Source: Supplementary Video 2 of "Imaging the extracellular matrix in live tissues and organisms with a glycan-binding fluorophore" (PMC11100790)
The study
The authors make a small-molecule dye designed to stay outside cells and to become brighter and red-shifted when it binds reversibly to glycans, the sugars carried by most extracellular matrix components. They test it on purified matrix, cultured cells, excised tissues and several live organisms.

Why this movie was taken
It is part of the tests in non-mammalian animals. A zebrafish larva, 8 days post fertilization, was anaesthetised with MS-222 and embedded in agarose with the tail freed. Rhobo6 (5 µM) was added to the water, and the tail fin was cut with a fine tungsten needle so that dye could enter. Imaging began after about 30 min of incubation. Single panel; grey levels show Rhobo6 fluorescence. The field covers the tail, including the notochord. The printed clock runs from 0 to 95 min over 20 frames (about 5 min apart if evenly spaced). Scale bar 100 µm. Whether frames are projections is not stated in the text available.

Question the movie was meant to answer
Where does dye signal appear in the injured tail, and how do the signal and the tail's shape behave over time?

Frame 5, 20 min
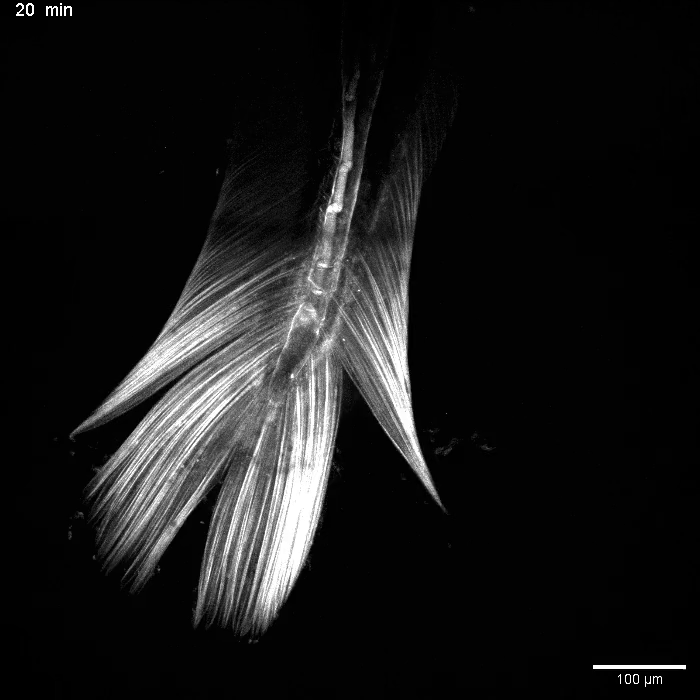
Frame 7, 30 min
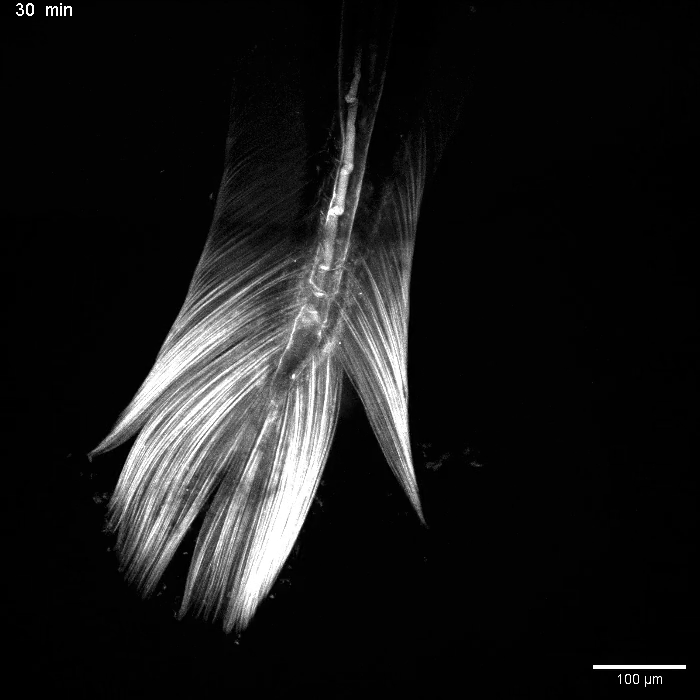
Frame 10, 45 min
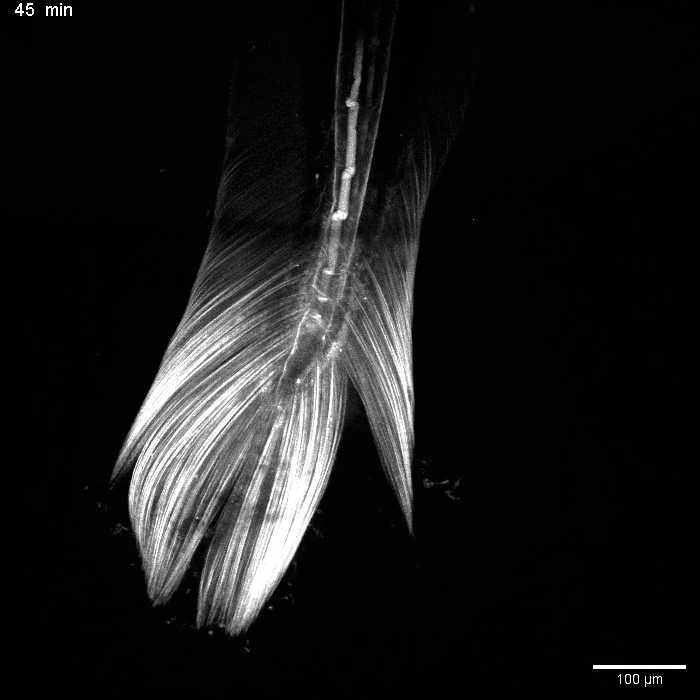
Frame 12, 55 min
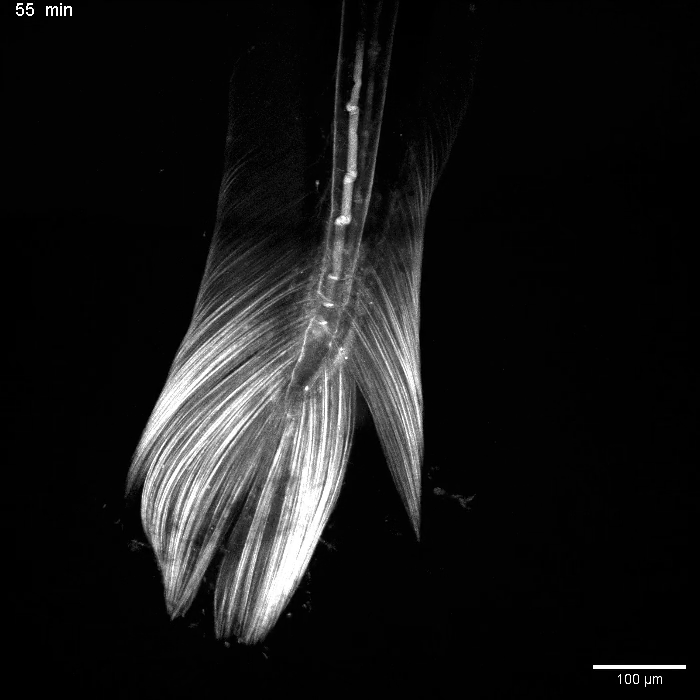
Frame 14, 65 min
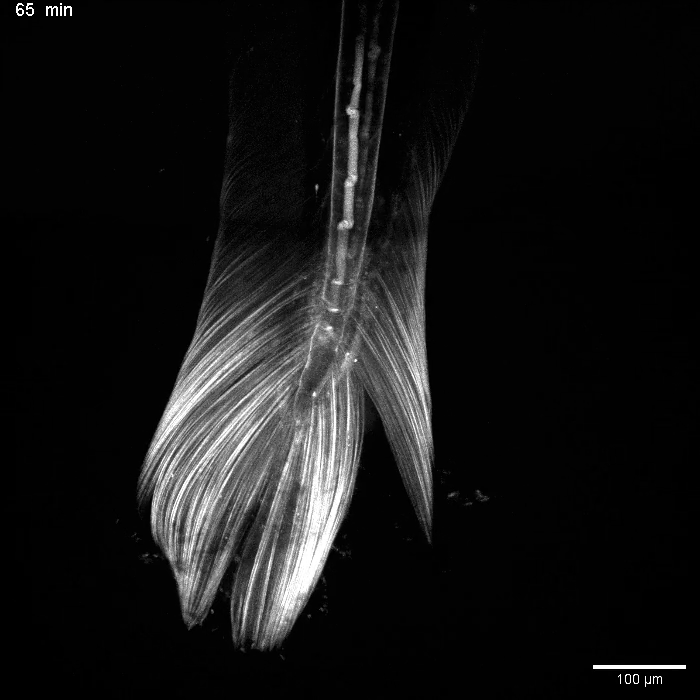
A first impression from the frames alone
Cut fin lobes gather into tapered points and stay gathered when the axis straightens. Seen: the broad, frayed inner distal lobe narrows to a point with a shoulder where its marginal rods curve inward, mainly over 20-45 min. The outer distal lobe stays blunter. The taper persists while the axis returns nearly to its starting angle, so axial bending alone does not explain it. Inference: a force within each lobe may draw the rods together, such as contraction at the cut epidermal margin, epidermal migration or mesenchymal cells pulling on several actinotrichia. If so, the rods are reporting wound-contraction strain in label-free cells. Lobes rolling out of plane remain possible.

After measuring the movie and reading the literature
Cut fin flaps draw together and stay gathered
In the one young zebrafish filmed, both end flaps of the cut tail fin narrowed within about 45 minutes and their stiff collagen rods stayed bunched; this fits the known contraction of wounded fin skin, but the cause was not tested and curling or passive movement could produce it.

The cause of this movement is untested: one fish, no depth data, no label for cells, actin or myosin, and no uncut or killed control. The other three movies show no fish.

A zebrafish tail fin is a thin skin fold stiffened by fanned collagen rods, the actinotrichia. Three cuts leave two distal lobes and two side flaps. The first reader saw the left lobe taper and stay tapered.

The shape change is real, in 2 of 2 distal lobes. Near the tips the left lobe narrows from 140 to 50 µm by 45 min and 39 µm by 95 min; the right narrows from 130 to 70 and 60 µm, at three thresholds. Tips move inward only 3-4%, and the uncut tail further forward keeps its width. The rods converge in projection near the tips. At near-equal axis angles, frames 3 and 20, the left widths are 118 and 39 µm, so bending alone fails.

The description needs correcting. Narrowing starts in the first interval, the right lobe is strongly affected, and the notochord tip recovers only about 60% of its swing. The left taper is mainly distal: at r=200 px its width goes 38, 28, 33 degrees. The central cleft closes to about 4 degrees and stops. The left flap meets its lobe, but the gap to the right flap only falls from 42 to 34 degrees.

Ordinary wound contraction is the best inference, about 55%. Needle tears at similar places contract in 15-20 min (PMC7721437), and cut fins form an actomyosin cable and close within an hour (PMC3527495). Timing counts against it: this movie starts about 30 min or more after cutting, yet narrowing is fastest in its first 35-40 min.

Sideways curling remains open, about 20%. The right lobe's outer edge becomes a saturated band while inner rods stay distinct. Passive movement is also about 20%: debris beside the right flap travels with its tip, out and back. Mucus could tie it to the flap, and the lobes stay narrow when the axis swings back, so this does not decide.

The paper prints four frames in Extended Data Fig. 5e, where the taper is visible, and calls them wound healing. It does not discuss or measure the shape in the passages read. What is new is small: a rod-level view of a probably known wound response. A z-stack, a myosin inhibitor and a killed control would decide it.

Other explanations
1. Sideways curling or rolling with little true in-plane gathering, about 20%. For: the right lobe's outer edge becomes a saturated band while its cleft-side rods stay distinct; the left margin forms a shoulder; burned fins are known to curl in projections (PMC6602581). Against: a strong lengthwise tilt is unlikely with a 3-4% tip-radius change, and proximal width is constant, but neither excludes sideways rolling. Projection type and z data unavailable. Curling may itself be driven by contraction.
2. Passive mechanics: settling or recoil of cut flaps, drag by fluid, mucus or gel, osmotic swelling, phototoxic shrinkage, about 20%. For: debris by the right flap moves about 116 px with the flap tip (about 140 px) in frames 1-9 and returns in the same direction later; motion coincides with the axis swing; narrowing starts with imaging. Against: lobes stay narrow when the axis and debris swing back. The debris may simply be stuck to the flap by mucus, so it does not decide.
3. Mesenchymal cells bundling rods, about 5%. For: myosin-dependent bundling in culture (PMC7591588). Against: that takes about a day, and gaps between separate flaps change too.
4. Axis bending, display scaling or fading alone: excluded by angle-matched frames and three thresholds.

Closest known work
Nearest: PMC7721437 (opened): 3 dpf fins torn by needle at places dorsal and ventral to the notochord tip; tissue reorganises and contracts around the wound over 15-20 min. Same kind of injury; differs in labelling skin actin, not rods, and in age and speed.
PMC3527495 (opened): 2 dpf amputation, actomyosin cable by 8 min, contracted by 30 min, closed by 60 min. Same contraction; straight cut, cells labelled, faster.
PMC7591588 (opened): mesenchymal bundling of actinotrichia in culture, lost with myosin II or Rho inhibition; no wound.
PMC5790375 (opened): collagen projections with dynamic epithelial extensions at the wound edge; not lobe gathering.
PMC6602581 (opened): fibre angles after transection and burn; curling caution.
PMC11409509 (opened): live actinotrichia dyes, rod movement in growth over days; no wound gathering in passages read.
Left as new: only the rod-level view, i.e. measured convergence of actinotrichia within flaps over the first two hours, in one fish.

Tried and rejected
My first draft said debris near the right flap did not move with the tissue; measuring it showed that it does, so I withdrew that and raised the passive rival. 'Closure of the whole fan' was narrowed: the right flap gap hardly closes relative to its lobe. Rod counting, integrated lobe intensity and cleft brightness could not separate gathering from overlap or curling. Single-rod tracking was not done: rods merge from about frame 6. Row 230 of the width control was unreliable in frames 1-2, so only row 260, frames 2-20, is used. Searches without a closer paper: checks.

